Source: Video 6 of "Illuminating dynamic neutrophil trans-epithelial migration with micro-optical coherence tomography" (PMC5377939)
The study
The authors use micro-optical coherence tomography (µOCT), a label-free method with about 1 µm axial resolution, to film live human neutrophils and a T84 human intestinal epithelial layer in co-culture. They also test interference with CD18 (beta-2 integrin), an adhesion receptor on neutrophils.

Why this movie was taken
It is the anti-CD18 counterpart of a movie of untreated neutrophils (Video 4). Neutrophils pre-treated with anti-CD18 antibody were placed on the basolateral side (above the filter), with the chemoattractant fMLP on the apical side (below). T84 cells grow on the underside of a porous Transwell filter, which appears as two bright lines with a darker gap; the chamber below has a glass bottom. Single panel, XZ cross-section (vertical is depth). Grey level is back-scattered and reflected light; there is no dye. Clock is hh:mm:ss, from 00:00:00 to 02:10:08, about 16 s per distinct frame (calculated; each is repeated about four times). Scale bar 50 µm. Temperature is not stated for this movie.

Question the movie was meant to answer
How do anti-CD18-treated neutrophils behave at the epithelium over about two hours, and where are they located over time, compared with untreated ones?

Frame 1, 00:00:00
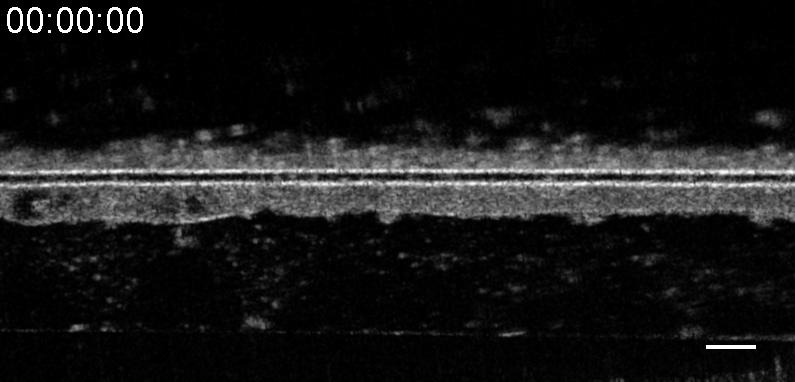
This is a rebuilt intestinal lining under inflammatory recruitment. T84 cells form a sheet roughly 35 µm thick under the filter, with their apical surface facing the fluid below, where fMLP, a bacterial-type peptide, acts as bait. Neutrophils start on the basolateral side, as if arriving from tissue. They normally sense the fMLP gradient through formyl-peptide receptors, polarise, crawl through the filter pores, squeeze between epithelial cells and emerge into the lumen. In other work, the first grip on the basolateral epithelium depends largely on CD11b/CD18. Antibody to CD18 should therefore leave chemoattractant sensing intact but weaken that adhesion, and the movie asks where the cells then stall.

At the start, most neutrophils are probably still on the loading side: a grainy, uneven band about 30 µm deep lies on the filter, several cells thick, with rounded bodies on and above it that are probably still settling. The epithelium is continuous, with a scalloped apical edge and a few dark pockets that may be fluid spaces or vacuoles. The lumen already holds fine scatterers and a few larger clumps near the glass. Without dye, these could be shed epithelial material or early-crossing neutrophils, so they serve as the baseline, not as evidence of migration.

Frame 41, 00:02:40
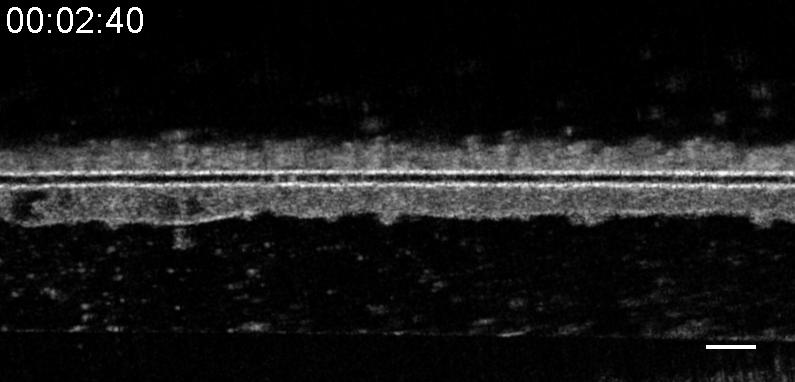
Neutrophils are still accumulating on the basolateral side, and none can be seen crossing. Different rounded bodies appear above the filter from one moment to the next, and the uneven band beneath them fills in modestly, most clearly toward the right, where low stretches gain several micrometres. Gravity is probably the main cause: cells of this size and density should sink a few micrometres per second, so they can reach the pile between frames without any integrin grip or chemotaxis. This build-up therefore does not yet test the CD18 block.

The T84 sheet keeps its thickness, its apical bumps and its main fluid-like pocket. The short column hanging from its apical surface was there at the start and stays attached, so it is not a newly emerged neutrophil. Luminal scatterers shift position but do not increase, and the clump near the glass looks flatter, perhaps from drifting or settling, which fits pre-existing material better than new arrivals. Less than three minutes is probably too short to reveal a migration defect.

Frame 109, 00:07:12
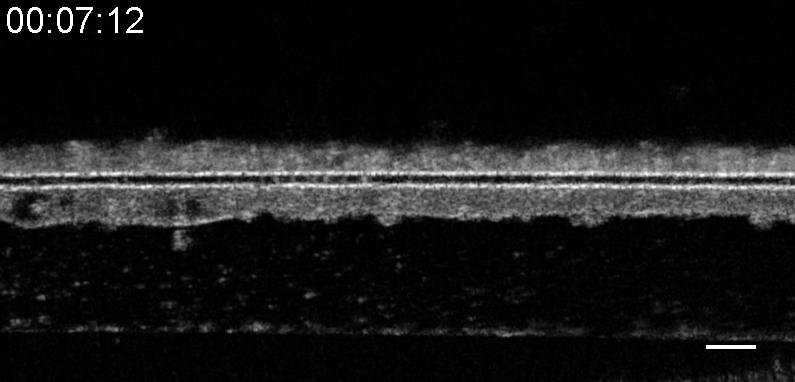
Delivery of neutrophils by sedimentation is nearly finished. Rounded cells were still arriving above the filter until about 05:36, but by 06:24 the fluid is almost empty, with only a few faint bodies left now. The pile has a more even top and is hardly thicker, as expected if the last cells filled the hollows and loosely held ones slumped or crawled sideways. Its fine texture keeps changing, so the cells may be shuffling, though individual paths cannot be followed. From here, any loss from this band would more plausibly reflect migration.

No crossing is visible. Small bright spots flicker within the filter gap; they could be cell material in pores, but none can be followed into the epithelium. The T84 sheet keeps its thickness, bumps and attached column. Luminal scatterers look sparser in suspension and more spread along the glass, which suggests settling debris rather than emerging neutrophils. Seven minutes still cannot separate a CD18 block from the normal delay before crossing.

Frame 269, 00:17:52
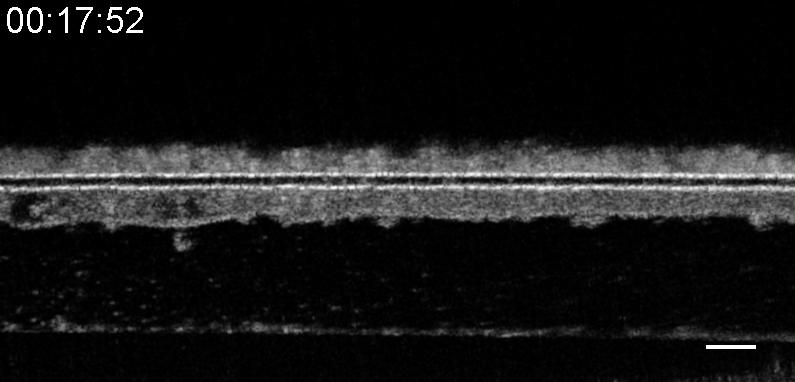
A few neutrophils may already be starting into the T84 sheet at one site, although almost all remain on the basolateral side. From about 10–12 min, the epithelium there scatters roughly 10% more strongly than at the start, while the rest of the sheet away from the pockets stays within 2–3%. This fits the first scattering cells lodging between epithelial cells, but the change is faint and a local change in the epithelium could look alike. The apical edge at the site has advanced only about 3 µm, and no separate body emerges.

The pile keeps most of its depth, but its fairly even top becomes low mounds separated by shallow notches, clearer from about 14:24, when the last straggler settles. This probably reflects local crawling, clustering or compaction: blocking CD18 need not stop neutrophils from sensing fMLP or changing shape.

The hanging column narrows at its neck into a compact, hooked tip, and suspended luminal scatterers become sparse, opposite to an influx of neutrophils. So little apical emergence at 18 minutes is not evidence of a block: untreated neutrophils filmed in the same way also show no sizeable apical cluster this early.

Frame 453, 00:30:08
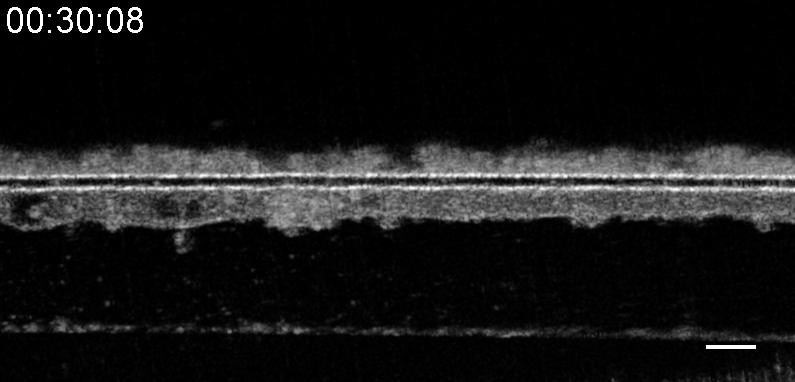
Neutrophils are now probably entering the T84 sheet as a group at one focal site. The scattering there, about 20% above its starting level at 20:00, climbs to nearly 30% by 30:08; the patch is roughly 70 µm wide, spans the sheet and pushes its apical edge about 13–15 µm into the lumen. Such steady, local growth fits cells arriving through nearby pores and packing between or beneath epithelial cells, perhaps because early entrants loosen junctions for followers. Epithelial swelling could look similar, since individual cells are unresolved and none can be traced through a pore.

The basolateral pile supports entry. Directly above the site its signal falls by about a fifth over this interval, while the more distant pile barely changes. The notch beside the site was already there, and sideways crawling could contribute, but the timing and place suggest that neutrophils are leaving the pile here.

Most neutrophils stay above the filter and nothing is seen detaching into the lumen, where suspended scatterers keep thinning. Patchy entry by groups is not peculiar to CD18 antibody: the untreated neutrophils of the companion movie also cross in discrete clusters and form their first clear apical bulge at about this time.

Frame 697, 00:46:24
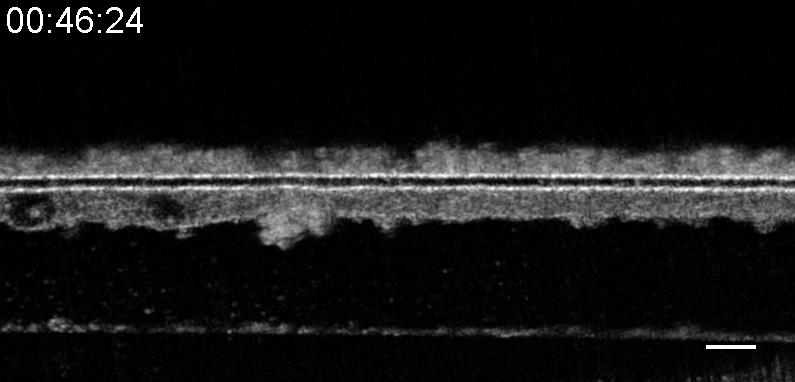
The neutrophils are moving from within the T84 sheet onto its apical face. Scattering inside the sheet at the focal site peaks near 36 min, about 35–40% above neighbouring epithelium, then falls below 20% by 46:24 as the mass beyond the apical edge more than doubles in section area. Early entrants are therefore probably emerging faster than followers replace them. The bulge reaches nearly 30 µm beyond its neighbours, stays 70–75 µm wide and becomes lobed, as expected of cells gathering outside the epithelium while held to it and to one another.

Above the site, the basolateral pile sinks to its lowest at about 36–40 min, then partly refills by the end. This pattern suggests that neutrophils drained into the site and neighbours then crept or slumped in; it is too deep to be only shading by the cells below.

No cell is seen detaching, and most of the pile stays put. The hanging column shortens to a stub, shedding, retracting or leaving the section. Nearby, the smaller of two paired dark pockets fills in while the larger grows into one well-defined dark space, probably fluid rearranging within the epithelium.

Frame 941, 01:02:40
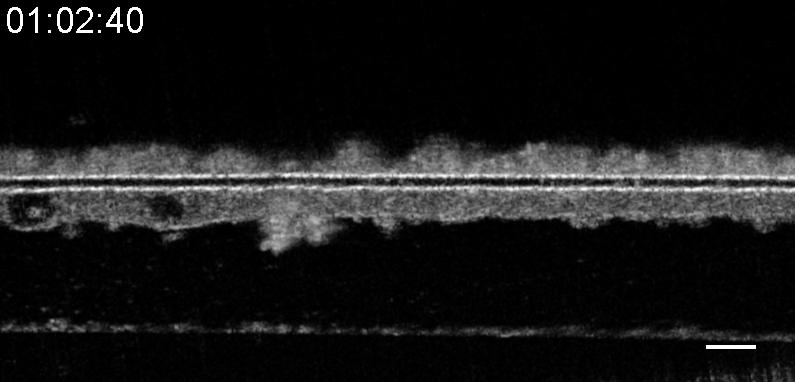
The apical mass keeps gaining neutrophils: its section area rises by about 40% over this interval, and one tip now reaches slightly over 30 µm beyond the neighbouring epithelium. Scattering within the T84 sheet stays about 10–15% above its surroundings, so some neutrophils are probably still passing through, though cells could also join from outside this section. Growth is uneven, with a pause and small loss around 00:54 before it resumes.

The cluster reshapes as it grows. Its apical face goes from lobed to a smooth slope around 00:54–00:56, then breaks into lobes again. Such remodelling suits motile cells held together better than simple epithelial swelling, although single cells remain unresolved. No cell visibly detaches, and luminal scatterers become sparser still.

On the basolateral side, the pile separates into more distinct, rounded mounds and thins again above the exit site, to roughly half the depth of its tallest neighbours. Drainage and sideways clustering could both contribute; clustering need not depend on CD18, and untreated neutrophils also gather into basolateral mounds. The hanging stub lengthens near 00:57, then draws up against the apical surface, so its length varies rather than falling steadily.

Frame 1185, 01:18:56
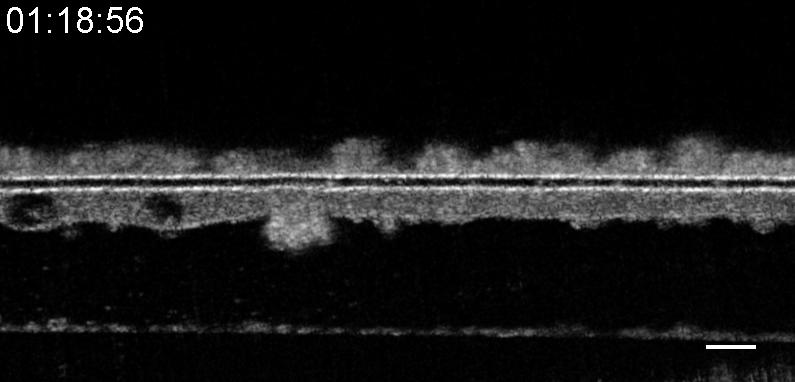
Net gain of neutrophils at the apical cluster pauses. It fills in between its lobes and peaks near 01:10–01:14, then loses roughly 15% of its section area by 01:18:56, remaining about 70–75 µm wide and 30 µm beyond its neighbours. Because no cell is seen falling, cells have probably packed closer, moved within the cluster or left the imaged plane. Scattering inside the T84 sheet is now less than 10% above its surroundings, so few neutrophils appear to be in transit, though the cluster below may shade the sheet slightly. The cluster slightly overhangs its attachment, so cohesion between neutrophils or grip on the apical epithelium must hold it against gravity.

On the basolateral side, mounds sharpen to nearly 40 µm and the gaps between them deepen, with only a thin, faint layer above the exit site. Continued clustering would explain this without a second crossing site, and none appears in this section.

In the epithelium, a cell-sized bright body inside the first dark pocket begins to fade as the dark space around it enlarges. It could be a trapped dying cell breaking down or drifting out of plane. The hanging stub flattens into the apical edge.

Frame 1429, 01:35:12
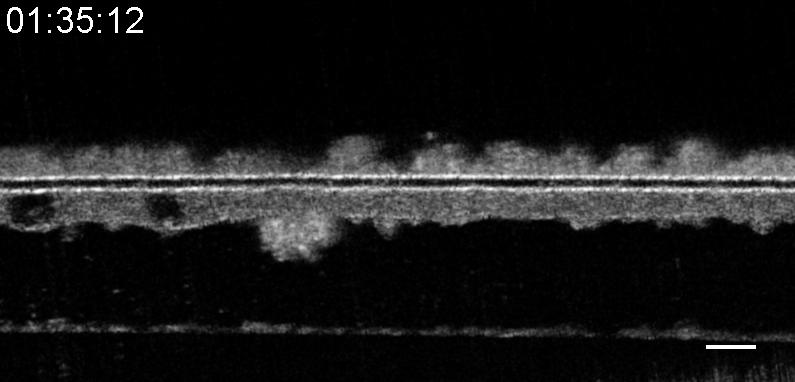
The apical neutrophil cluster enlarges again, with section area about half as large again by the end. The first step is abrupt: from about 01:22 to 01:24 it gains over a fifth, as bright bodies appear along its lower face. That is probably too fast for new crossings alone and suggests cells rolling or crawling in from elsewhere on the cluster. The T84 sheet above no longer scatters more than its neighbours, so there is little sign of many cells in transit.

Between about 01:25 and 01:28, one or a few bodies roughly 10–15 µm across hang below the cluster, at times separated from it by a narrow dark gap. This is the nearest view of individual cells at the margin. By about 01:29 the margin is rounded again; they probably rejoined it or left the section, and no body is followed falling to the glass. Loosely tethered cells that remain attached suggest that release, rather than arrival, is the limiting step. The cluster ends 75–85 µm wide and nearly 40 µm deep.

On the basolateral side, mounds remain tall while the layer above the site stays thin. A small body appears over one mound from about 01:30. The body inside the first epithelial pocket fades further.

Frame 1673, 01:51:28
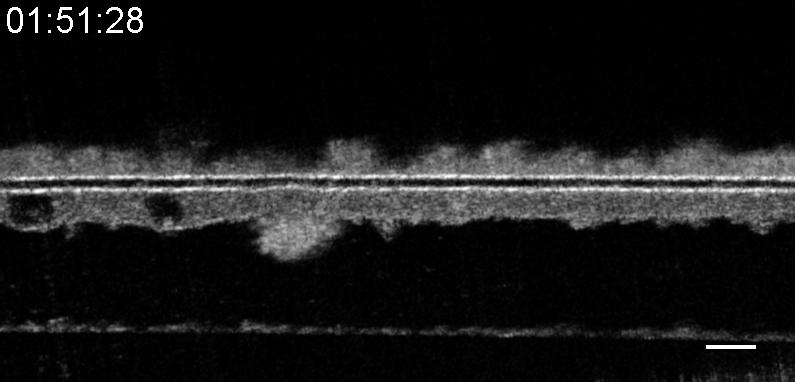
The apical neutrophil cluster remodels with almost no net growth: its section area changes by only about 5%, and it still reaches about 40 µm beyond the neighbouring T84 surface. Short projections extend from one side around 01:40–01:44 and are drawn back. By 01:48 others extend from the opposite side, and these are nearly gone at 01:51:28, leaving a smoother, lopsided wedge. Alternating extension and retraction within minutes suits motile neutrophils crawling at the margin while still gripping each other or the epithelium, although movement through the section could contribute. Because CD18 is targeted, that grip may rely on other adhesion molecules, incomplete blockade, or the two-armed antibody itself linking neighbouring cells. No cell is seen leaving.

On the basolateral side, several mounds lose 3–7 µm of height, but the deepest gaps remain, so the cells are redistributing rather than returning to an even layer. From about 01:46 a faint haze lifts above the pile over the second dark pocket while the dense pile beneath it becomes lower. This may be loosened cells rising from the top or a mound partly outside the imaged plane. Most neutrophils remain above the filter, and no second exit site appears in this section.

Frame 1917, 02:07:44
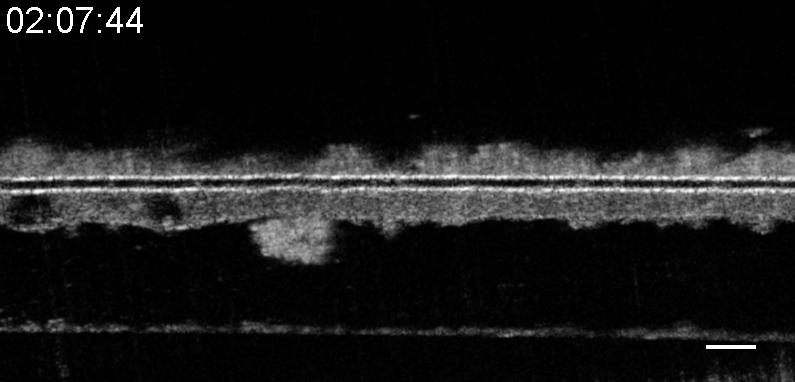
The apical neutrophil cluster grows once more. Its section area rises by about 15%, most of it between about 01:58 and 02:01, as the lopsided wedge fills out into a lobed mass slightly over 40 µm deep. Cells may be joining from neighbouring parts of the cluster or crossing in small numbers. The T84 sheet above shows no bright patch, but the cluster shades it slightly, so sparse crossing could be missed. At 02:05 short projections reach sideways, and by 02:07:44 they have gone, leaving a steep-sided block over 80 µm wide. Cells at the margin probably crawl outward and then retract or leave the section. No release into the lumen is seen.

On the basolateral side, the haze over the second pocket condenses into a rounded mound by about 01:57–02:00, then sinks and thins again, so cells there probably shift within or through the section. Other mounds also become lower by the end. Two small bodies newly above the pile may be loose cells or debris. Both epithelial pockets remain open.

Most neutrophils are still basolateral after two hours, but so are untreated ones in the companion movie. What stands out here is that this cluster has grown without visible release.

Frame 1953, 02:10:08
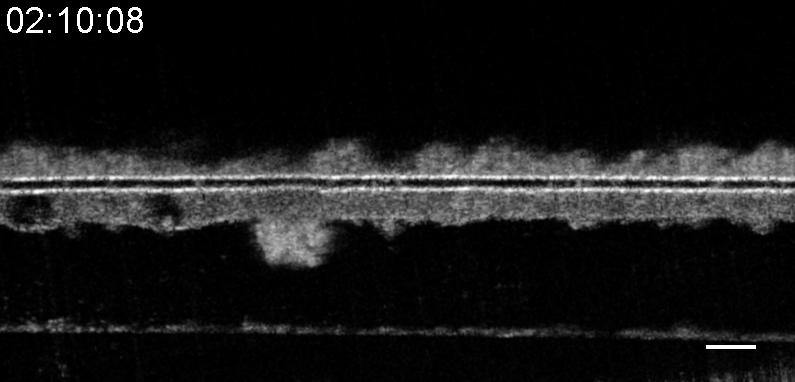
The system ends close to steady state: the apical neutrophil cluster holds its position with little gain and no visible release. It remains about 80–85 µm wide and roughly 45 µm deep. Its margin shifts by only a few micrometres, consistent with motile cells rearranging while cohesion or apical attachment bears the weight of the mass. The epithelium above shows no renewed bright patch that would suggest a fresh wave of entrants.

The basolateral mounds persist with small changes in outline, and the layer over the exit site stays thin. The two small bodies above the pile disappear by about 02:09, having settled or left the section. Both T84 pockets remain open.

Over two hours, anti-CD18-treated neutrophils have entered at one site in this section, gathered on the apical face and stayed there. The basolateral layer lost only about 10% of its height, much as in the untreated movie, so this section does not show that CD18 antibody kept more cells above the filter. The clearer difference is after crossing: one large untreated cluster largely broke up at about 90–95 min, whereas this one did not. That points to delayed release from the epithelium or from other neutrophils, although one section cannot establish the cause.

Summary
Neutrophils sense apical fMLP and normally reach it by gripping the basolateral T84 surface, partly through CD11b/CD18, and squeezing between epithelial cells. Here, CD18-antibody-treated neutrophils settled until about 00:06 into a basolateral band roughly 30 µm deep, whose top later broke into mounds.

From about 00:10–00:12, stronger scattering developed in one patch of epithelium, probably neutrophils entering. It peaked near 00:36, then faded as a mass grew on the apical face while the pile above it thinned. The cluster bulged nearly 30 µm by 00:46. It grew in steps, pausing around 01:14–01:22 and 01:35–01:58, and ended about 80–85 µm wide and 45 µm deep. Near 01:25–01:28, cell-sized bodies hung below it, but none was followed falling. No second site opened in this section, and the surrounding T84 sheet kept its thickness. Single cells were never resolved crossing.

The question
Most anti-CD18-treated neutrophils stay above the filter, and one group crosses from about 00:10–00:30, accumulates on the apical face and remains there to 02:10:08. The untreated Video 4 changes how this reads. There too the basolateral layer loses only about 10% of its height, as here, and the first clear bulge appears at about 30 minutes. By the end, untreated neutrophils have formed roughly nine smaller apical groups across about 1 mm, against one large group here across 0.8 mm, but the total apical bulge per length is similar. These sections therefore do not show a clear block of crossing. They differ more in release: one large untreated cluster mostly breaks up at about 90–95 min and free bodies appear in the lumen, whereas this cluster only grows. The authors likewise describe the treated cells as staying attached in greater proportion. Their 3D Video 7 agrees: isotype-control clusters shed heavily onto the glass by about 70 min, while anti-CD18 clusters persist, with shedding that becomes obvious only from about 90–100 min. It also shows many anti-CD18 clusters, so a single exit site is partly a matter of where this section falls.

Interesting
First, treated neutrophils cross but do not let go. Gut epithelial ICAM-1, a CD18 ligand, is reported to be apical (PMC8415445), so blocking CD18 might be expected to free cells from the apical face; the opposite is seen. Other adhesion molecules, a need for CD18 to crawl away, neutrophil extracellular traps, or the two-armed antibody cross-linking neighbours could explain it; the isotype control does not exclude cross-linking. Comparing Fab fragments with whole antibody, blocking other adhesion molecules, and DNase with DNA staining would separate these. Confidence is good in retention, low in its cause.

Second, anti-β2 antibody lowers neutrophil migration across airway cells (PMC8415445), and many T84 assays count cells in the apical chamber (PMC10077474). Cells that cross but hang on could be counted as not migrated. Imaging and chamber counts with and without gentle detachment, on the same filters, would test this.

Third, entry is focal and collective. A weak junction, or loosening by early entrants, could let others follow. Clustering before crossing and cohesive apical groups are also reported in airway epithelium (PMC5557980) and in untreated cells here, so neither needs CD18 blockade. Labelled neutrophils with a junction marker would show whether junctions open before or after entry; blocking LTB4 receptors would test swarm-like signalling.

